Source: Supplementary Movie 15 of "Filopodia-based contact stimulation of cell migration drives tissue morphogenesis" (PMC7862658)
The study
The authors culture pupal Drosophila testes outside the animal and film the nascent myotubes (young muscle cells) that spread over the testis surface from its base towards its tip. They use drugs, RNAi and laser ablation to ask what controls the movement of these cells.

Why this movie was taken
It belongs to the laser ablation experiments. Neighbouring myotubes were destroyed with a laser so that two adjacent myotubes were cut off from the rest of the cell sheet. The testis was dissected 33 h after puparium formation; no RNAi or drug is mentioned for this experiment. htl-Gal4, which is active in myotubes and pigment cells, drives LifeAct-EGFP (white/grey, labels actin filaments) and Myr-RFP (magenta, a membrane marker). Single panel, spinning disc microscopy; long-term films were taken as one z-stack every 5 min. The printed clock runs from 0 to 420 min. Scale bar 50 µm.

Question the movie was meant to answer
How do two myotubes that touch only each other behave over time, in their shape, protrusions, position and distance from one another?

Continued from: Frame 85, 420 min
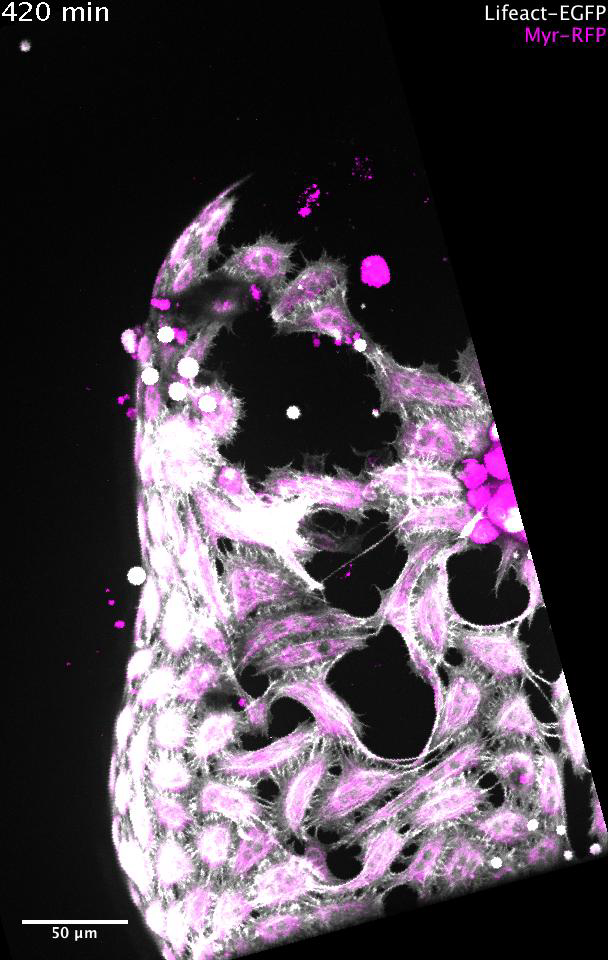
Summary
Nascent myotubes spread over the testis by extending actin-rich filopodia while holding on to neighbours, so contacts and free edges together shape each cell's pull. The isolated pair starts side by side (0 min), compacts by 30 min and loses a long actin process by 40 min. It then repeatedly turns and stretches: oblique at 45 min, in line with the testis axis by 85 to 105 min, stretched apart at 130 min, drawn together by 155 min, and side by side by 240 min. Between about 115 and 185 min it also moves roughly 15 µm tipward. From about 250 min, filopodia of the column approach the basal cell; by 350 min an actin-rich bridge joins them, and the opposite arm closes in. The connected column gains roughly 9 to 18 µm between 45 and 85 min, while the pair gains none, then moves in steps of about 5 to 15 µm and stalls after about 300 min.

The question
The two myotubes stay together and repeatedly rearrange around their contact. Their bodies stay roughly 16 to 23 µm apart, apart from a stretch to about 27 µm at 130 min, and settle near 18 µm from 350 min. They neither disperse nor visibly fuse, since actin keeps marking the boundary. Filopodia line nearly all free margins until re-contact; by 405 min the rearward and bridge-side edges are smooth and concave, and longer filopodia remain tipward.

The pair does change position. In the first 60 min it shifts about 17 µm toward the base, together with nearby fragments and a dim neighbouring cell, so this is probably movement of the tissue. From 45 to 420 min it moves about 18 µm tipward in the field, while three separate groups of debris on its tipward side move some 27 to 37 µm toward the base. Relative to them the pair gains about 45 µm or more, and the RFP-rich fragments pass from ahead of the pair to behind it. Slow net migration is therefore likely if the debris marks the testis surface; debris movement and surface curvature remain alternatives. The column advanced more, by about 40 µm in the field, most of the difference arising by 85 min and during later infilling. After about 250 min the pair may no longer be isolated. One pair cannot show whether lost neighbours, ablation damage or local surroundings explain the lag.

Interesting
First, large openings keep smooth, concave actin rims (45 to 420 min) while several small ones narrow, and partitions can break. Rim tension may round gaps while filopodia-bearing edges close them. I am fairly confident of the pattern, less of the forces; cutting a rim and measuring recoil, with a myosin reporter, would test it.

Second, myotubes on the basal side of the largest gap become long and parallel by 185 min, and more basal cells look spindle-shaped by 420 min. Unablated testes from the same study also develop long cells aligned across the testis axis over a similar time, so maturation toward muscle is a likely contributor and ablation is not required. In other work, myosin II regulatory light chain is enriched at the ends of stretching testis myotubes (PMC5769643), so tracking myosin here would be informative.

Third, small bright cells, some spindle-shaped at 185 and 295 min, are mostly round by 420 min and seem more numerous. Round bright bodies also accumulate in unablated cultures, so they are not simply ablation debris. They could be detached pigment cells, blood cells or dying cells; lineage, haemocyte and caspase markers would distinguish these.

